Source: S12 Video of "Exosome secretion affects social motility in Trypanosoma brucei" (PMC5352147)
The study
The authors work with procyclic (insect-stage) trypanosomes, which migrate in groups on semi-solid agarose. They silence SmD1 by RNAi, which disturbs spliced leader RNA biogenesis and trans-splicing, and study the vesicles the cells release and whether these matter for group migration of other parasites.

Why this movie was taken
It is a higher-magnification view of a colony in which wild-type cells were plated together with SmD1-silenced cells (silenced for 2 days before plating; the related mixing experiment used a 1:1 ratio). The SmD1-silenced cells express ZC3H41-GFP (green); wild-type cells carry no fluorescent label and are seen only in the grey transmitted-light image. Single panel, green over grey, showing one rounded group of cells. Imaged at room temperature. The printed clock runs from 00:00 to 14:20 hrs over 87 frames, which works out at about 10 min per frame; how long after plating 00:00 falls is not stated. Scale bar 200 µm.

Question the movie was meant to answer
How are the labelled and unlabelled cells arranged within a group in the mixed colony, and do the arrangement, the green signal or the group's outline change over time?

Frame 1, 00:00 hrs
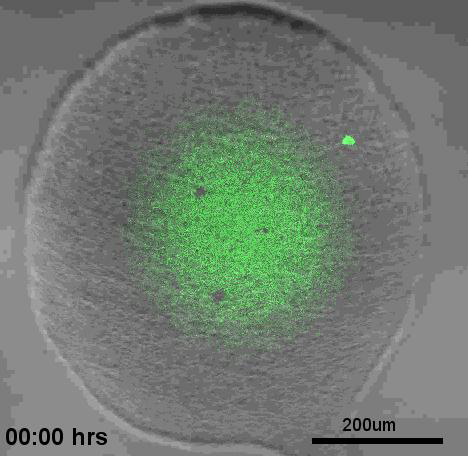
Procyclic trypanosomes are slender cells that swim by a beating flagellum attached along the body. On semi-solid agarose they collect in a thin fluid film, and in other work such groups advance together as projections, steering by cues from their own and neighbouring parasites. Here wild-type cells share a colony with cells in which silencing of SmD1 disturbs spliced leader RNA production and so trans-splicing, the step that caps every mRNA. The authors ask whether vesicles released by such stressed cells alter how other parasites migrate. ZC3H41-GFP marks only the silenced partner, although ZC3H41 has also been found in released vesicles (PMC10064699), so some signal could be extracellular.

At the start the two populations are already unevenly distributed. Silenced cells concentrate in a core about 350 µm across, whose signal fades outward, while a broad rim of the roughly 600 µm group shows cell texture but little GFP, so it is probably mostly wild type. A thicker centre and a display cut-off could exaggerate this contrast, and unlabelled cells mixed into the core would be hard to see. Small GFP-free spots in the core may be gaps or debris; the isolated intense spot in the rim could be a clump of labelled cells or debris. The transmitted-light picture at this time point appears to be out of sequence with the rest of the movie, so only the GFP is a safe starting reference, not the group's outline. One frame cannot say whether sorting, poor motility or repulsion produced this arrangement.

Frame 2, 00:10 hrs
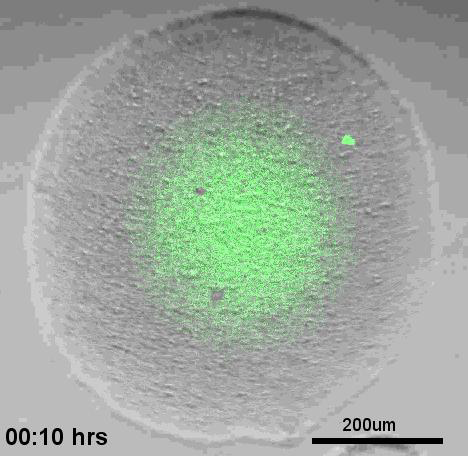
The silenced cells occupy a central core inside a closed group that lies close to another one. In other work procyclic trypanosomes in such crowded films swim at a median of about 3–8 µm per second (PMC7987620), fast enough for free swimmers to mix across this group within 10 minutes. The core keeps its position, width and graded edge, so the labelled population is probably crowded, weakly motile or otherwise confined; individual cells could still be moving within it. Its GFP is no stronger than 10 minutes ago once the brighter transmitted-light picture is discounted.

The group's border now closes along the lower side, so this is a rounded, separate-looking group rather than the tip of a projection. Below its lower right flank, the edge of a second group curves into view, roughly 80 µm away across bare agarose. The preceding transmitted-light picture seems to belong to another time, so the apparent change of outline since then cannot be read as cells moving. The bright rim spot and two GFP-free spots hold their places, so they are probably immobile clumps or debris rather than transient gaps between swimmers.

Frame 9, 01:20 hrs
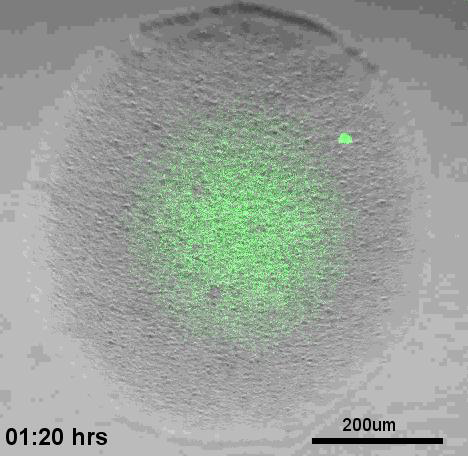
The silenced cells remain in the centre and hold most of their ZC3H41-GFP signal for the first 50 minutes, then lose it faster, so that about a third has gone by 01:20. The delay may partly reflect a core too bright to display its first losses. The core turns from nearly solid to grainy at roughly the same width. Its upper fringe strengthens slightly around 00:50 and then fades, while the rest of the rim gains nothing, so no labelled front migrates outward. Fewer labelled cells in the focal plane, dispersal below detection, reporter loss or photobleaching could each explain the dimming, and focus drift may contribute, because the small GFP-free spots also blur. The rim clump stays bright, but it is probably saturated and so is a poor control.

The wild-type-rich rim is still restless: its fine cell pattern is only partly preserved from one time point to the next and is substantially replaced within an hour, as expected of swimmers exchanging places in a crowded film. At the margin the cells now end short of the fading outer border, leaving a smooth, apparently cell-poor band most noticeable along the left and lower sides, while the right border draws in by roughly 10 µm. The fluid film may be flattening or soaking into the agarose. The neighbouring group has withdrawn below view since about 00:30, and this group sends out no projection.

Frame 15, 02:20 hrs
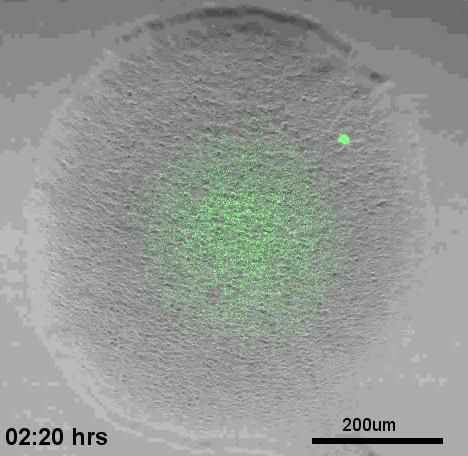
A second group of trypanosomes swings back from below and joins this one. Its edge reappears beneath the lower right flank at 01:30, advances by roughly 40 µm in the next 10 minutes, and by 01:50 meets the closed border, which opens at the point of contact. The notch between the two groups then recedes out of view by 02:20, as when two fluid films coalesce and their bridge widens. An advance of a few micrometres per minute matches groups migrating in other work (PMC2813273), where the edge moved at 2.3 µm/min. Neither the newcomer nor the contact zone shows detectable GFP.

The silenced cells stay in their central territory while ZC3H41-GFP falls by roughly a further third, mostly before 01:50, and then almost levels off. The core becomes sparser in place and the rim gains no clear signal, so labelled cells are not visibly streaming toward the contact. Cell texture persists where GFP fades, so the centre has not emptied. A step followed by a plateau is not the smooth decay expected from photobleaching alone; a focus shift, reporter loss, or unlabelled swimmers mixing in could add to it. Focus cannot be the only cause, because the margin partly recovers its detail while the GFP does not. The lower GFP-free spot and the rim clump stay put, supporting immobile material.

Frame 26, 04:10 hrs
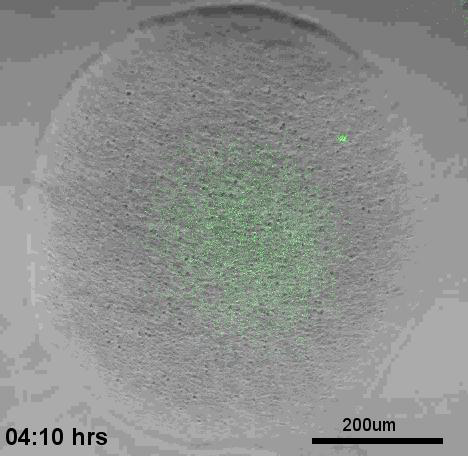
The cells come largely to rest in this interval. Between about 02:20 and 03:20 the fine pattern of cell texture, which had been renewing itself, begins to repeat from one time point to the next, in the labelled core and the unlabelled rim alike. Actively migrating colonies in the companion movies lose most of such a pattern between time points, although a dense colony body keeps more. The likeliest reading is that most cells stop swimming or jam, from drying, crowding, light damage or stress; a focal plane settling on an immobile layer could mimic it. Since both territories stop together, nothing points to an effect confined to silenced cells. Small dark points become clearer in both and hold their positions, perhaps rounded or dead cells, debris or tiny gaps.

The silenced cells keep to the centre while ZC3H41-GFP falls by about half, with most of the loss after about 03:00. The labelled area narrows slightly, mainly at its upper and left edges, as its faint fringe drops below detection, and the rim gains no signal. The rim clump now also shrinks and turns grainy in place, which favours photobleaching or reporter loss over dispersal. The lower right side remains open where the neighbouring group joined, and a new concave border becomes visible there. No projection forms.

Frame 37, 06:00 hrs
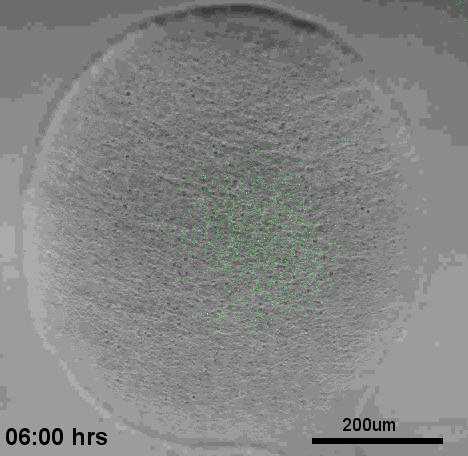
The silenced cells still occupy the centre, but their visible territory shrinks from about 320 to 240 µm across as ZC3H41-GFP fades. Its sparser left flank disappears first while the rim gains no signal, as expected if a graded core drops below detection; the narrowing need not mean that cells moved inward. The rim clump flickers, then almost vanishes in place, strengthening the case for photobleaching or reporter loss over dispersal. Reporter synthesis may also be failing, since trypanosome mRNAs need the spliced leader that SmD1 silencing disturbs. Against that, in the companion lower-magnification movie of the mixed colony the labelled cells show no comparable fading over 16 hours, although that display may be saturated, so the light dose at this magnification is the likelier cause.

Cell texture persists throughout the centre, so the labelled cells have not left. The same pattern stays recognisable across core and rim for the full 110 minutes, with no more than a micrometre or two of common drift. Few cells can therefore be swimming or exchanging places, and slow mixing of the two populations has become unlikely, although the movie cannot tell arrested from dying cells. The left border becomes sharper and bows out by perhaps 10–15 µm without any advance of the cells. This suggests fluid-film reshaping, and still no projection forms.

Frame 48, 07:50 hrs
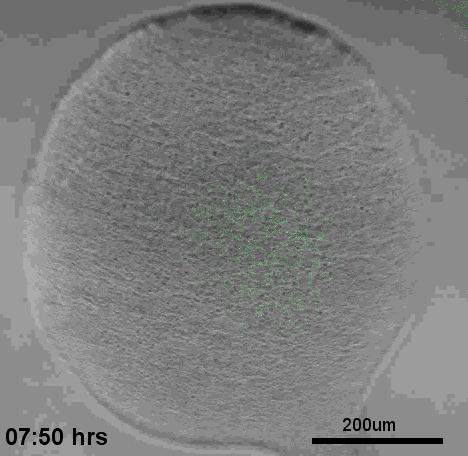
The silenced cells hold the centre while ZC3H41-GFP fades more gradually than before, its visible territory shrinking from about 240 to 210 µm as the fringe drops out. The loss is again greatest on the left, so the remaining signal lies increasingly toward the right, yet its right edge does not advance into the rim. The populations show no sign of remixing, though labelled cells below detection would be missed. Specks also increase in one corner outside the group; the companion movies of labelled colonies likewise gain background on bare agarose over hours, so this is probably rising background rather than cells.

The cells themselves remain at rest. In the core, rim and right flank alike the texture keeps its pattern and moves by less than about 2 µm in 110 minutes, so apparent changes along the right and lower right borders are the edge of the fluid film changing shape or focus, not cells spreading. The lower outline now flares clearly out of view between its two sides, with sharp borders on both. That open neck lies where the neighbouring group joined earlier, so the two films probably remain connected, but the movie shows no labelled cells passing through it.

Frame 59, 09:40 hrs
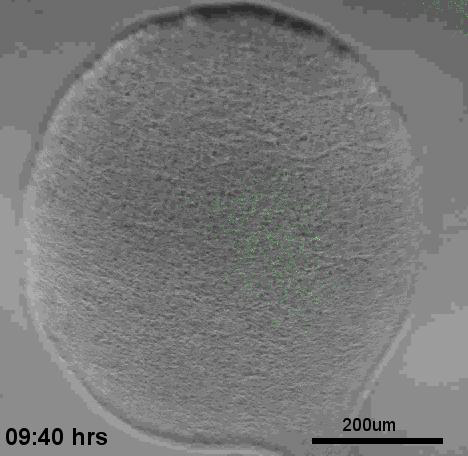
The silenced cells keep their off-centre territory while ZC3H41-GFP loses roughly another quarter. The visible territory stays roughly 200 µm across, and its outline flickers too much to show migration. A faint patch that returns briefly in the upper-right rim around 08:40 sits exactly where the bright clump faded earlier, so it is the remnant of that clump and not labelled cells mixing outward. Photobleaching and reporter loss remain the likeliest causes of the decline, and the dense cell texture throughout the group argues against the centre emptying.

The group stays arrested: the fine texture of both core and rim is still recognisable in the same place after 110 minutes. The border mainly changes contrast, so a static film with little pressure from swimming cells explains it better than active spreading. Short wavy streaks in the upper-right rim keep their positions to the end of the interval; they are probably packed, aligned cells or folds in the film, and too persistent to be streams of swimmers. The group shows no new projection at its visible margin.

The specks outside keep clustering in the same corner, as expected of uneven background rather than random noise; labelled cells beyond view cannot be excluded.

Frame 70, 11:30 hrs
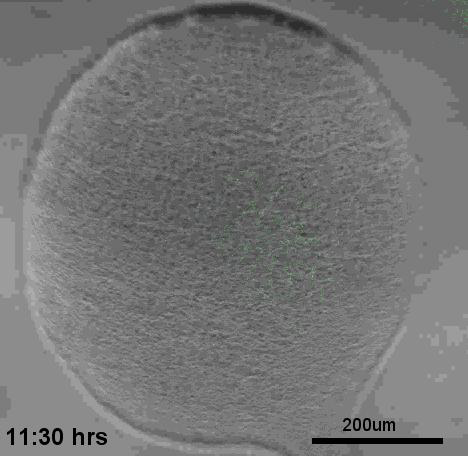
The silenced cells keep their off-centre territory, and no GFP front enters the rim. ZC3H41-GFP falls by about another third, and the visible patch, now roughly 160–190 µm across, narrows only slightly. The shape of what remains flickers, so the narrowing again reflects a detection limit more than cells moving. Dense cell texture persists where the signal drops out, consistent with gradual bleaching or reporter loss in cells that stay put.

The mostly unlabelled right flank shows a small inward shift of its bright border, but the cells just inside it do not move, so the film edge or its focus is changing, perhaps through drying or drainage into the agarose. The whole texture of the group repeats even more faithfully than before, in core and rim alike. The wavy streaks in the upper-right rim are still in the same place, which favours a stable fold in the film or a tightly packed layer of cells. With so little rearrangement anywhere, the lack of mixing now says little about whether one population avoids the other: neither is visibly swimming. The visible margin still forms no projection.

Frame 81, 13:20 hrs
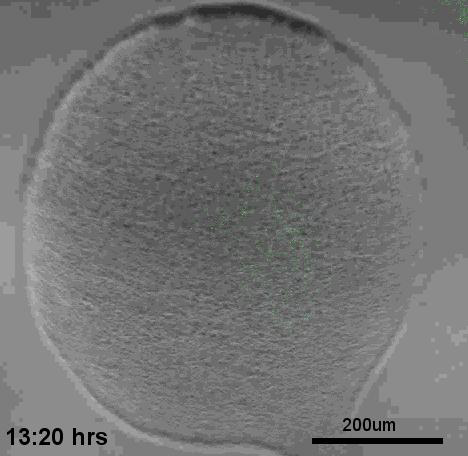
The group is at a standstill: over these 110 minutes the silenced cells keep their off-centre territory, the mostly unlabelled rim neither spreads nor retracts, and the cell texture of both repeats in place. ZC3H41-GFP becomes slightly sparser. Its patch shifts shape from one time point to the next, and a few faint points reaching lower in the group after about 12:20 come and go without any trend, so they do not show labelled cells moving toward the neck. Cell texture still fills the centre, so bleaching or reporter loss remains likelier than the core emptying. With so little signal left, the GFP alone could not reveal slow mixing, but the fixed texture makes wholesale exchange of cells unlikely.

The steady margin suggests that arrested cells exert no net push on their surface film. The wavy streaks in the upper-right rim soften late in the interval but keep their positions, so a small change of focus or film thickness is likelier than cells rearranging. No projection forms at the visible margin.

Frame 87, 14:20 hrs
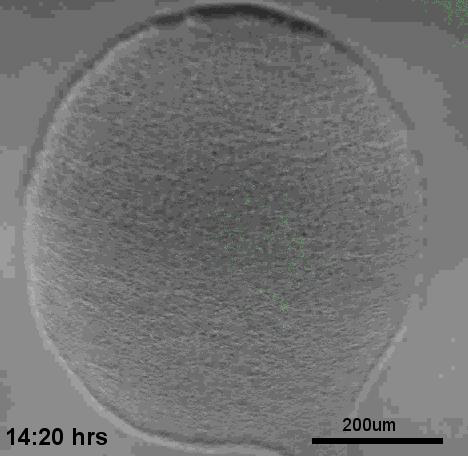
The silenced cells end the movie in the same off-centre territory, with the mostly unlabelled rim and visible margin unchanged. ZC3H41-GFP is slightly sparser; its bright points change place between time points, and the small cluster at its lower end is too faint and brief to show labelled cells migrating. The whole texture of core and rim holds its place through this last hour, dark points and wavy streaks included, so most cells are probably immobile. The streaks vary only in sharpness, as expected of focus or film thickness. Specks in the corner outside the group spread slightly; rising background is the likeliest source.

Across the movie the two populations show no detectable remixing, and the group launches no new projection, although it fused with a neighbouring group before 02:00. Avoidance of stressed cells through released vesicles is compatible with the arrangement, but so are poor motility and crowding. The segregation predates the first frame, and from about 03:20 both populations were largely at rest. Most of the record therefore shows an arrangement frozen in place rather than one that cells were free to change.

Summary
Procyclic trypanosomes swim by flagellar beating but are held together here in a crowded surface film. At 00:00, SmD1-silenced cells expressing ZC3H41-GFP occupy a graded core about 350 µm across, inside a roughly 600 µm group whose rim is probably mostly wild type. That segregation predates the movie and persists throughout.

From 00:10 the group is closed and separate. A second group approaches from below at 01:30 and fuses with it by 01:50, leaving an open neck at the lower right. Between about 02:20 and 03:20 the cell texture of core and rim stops renewing and then stays fixed, so most cells have probably stopped swimming.

ZC3H41-GFP holds for almost an hour, drops by 01:50, pauses, and fades again after about 03:00 to a sparse, off-centre patch by 14:20. The rim gains no sustained signal, cell texture still fills the centre, and a stationary bright clump fades in place. Photobleaching or reporter loss therefore explains most of the decline better than mass outward migration. The transmitted-light picture at 00:00 matches the final hours and is probably out of sequence, so the group's outline should be compared from 00:10 onward.

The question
Partly answered. The labelled SmD1-silenced cells are concentrated centrally, and the surrounding cells with little GFP are probably mostly wild type. The same labelled centre and unlabelled rim recur in a moving drop in the companion mixed-colony movie, so this group is not unique. No labelled front enters the rim. GFP falls throughout. The outline does change: a closed border opens where a neighbouring group joins, and afterwards only its film edge shifts.

Fading could hide slow mixing, and unlabelled cells within the core cannot be recognised. After about 03:20 the cells barely rearrange, so lasting segregation is no longer a test of avoidance. The movie cannot tell vesicle-driven avoidance from poor motility or crowding, and it includes no colony without silenced cells.

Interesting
1. Core and rim come to rest together at about 02:20–03:20, whereas a mixed drop in the companion movie travels hundreds of micrometres over several hours. Light damage, drying or signals from silenced cells could stop them; a focal plane settling on an immobile layer could mimic it. Confidence is high that the texture becomes fixed, low for the cause. Track single cells at video rate, compare wild-type-only groups, and vary the light dose.

2. A neighbouring group fuses with this one about an hour before the arrest. Motile newcomers could have brought wild-type cells, fluid or vesicles, but they show no detectable GFP and the timing may be coincidence. Confidence is high for the contact, low for any consequence. Image a wider field with both populations labelled.

3. The remaining ZC3H41-GFP lies to the right of the original core centre from about 06:00, because the left side drops out first. The cells do not shift with it, so uneven illumination, thickness or reporter retention is likelier than migration. Confidence is high for the offset, moderate against migration. Test with a stable second label and correction for illumination.

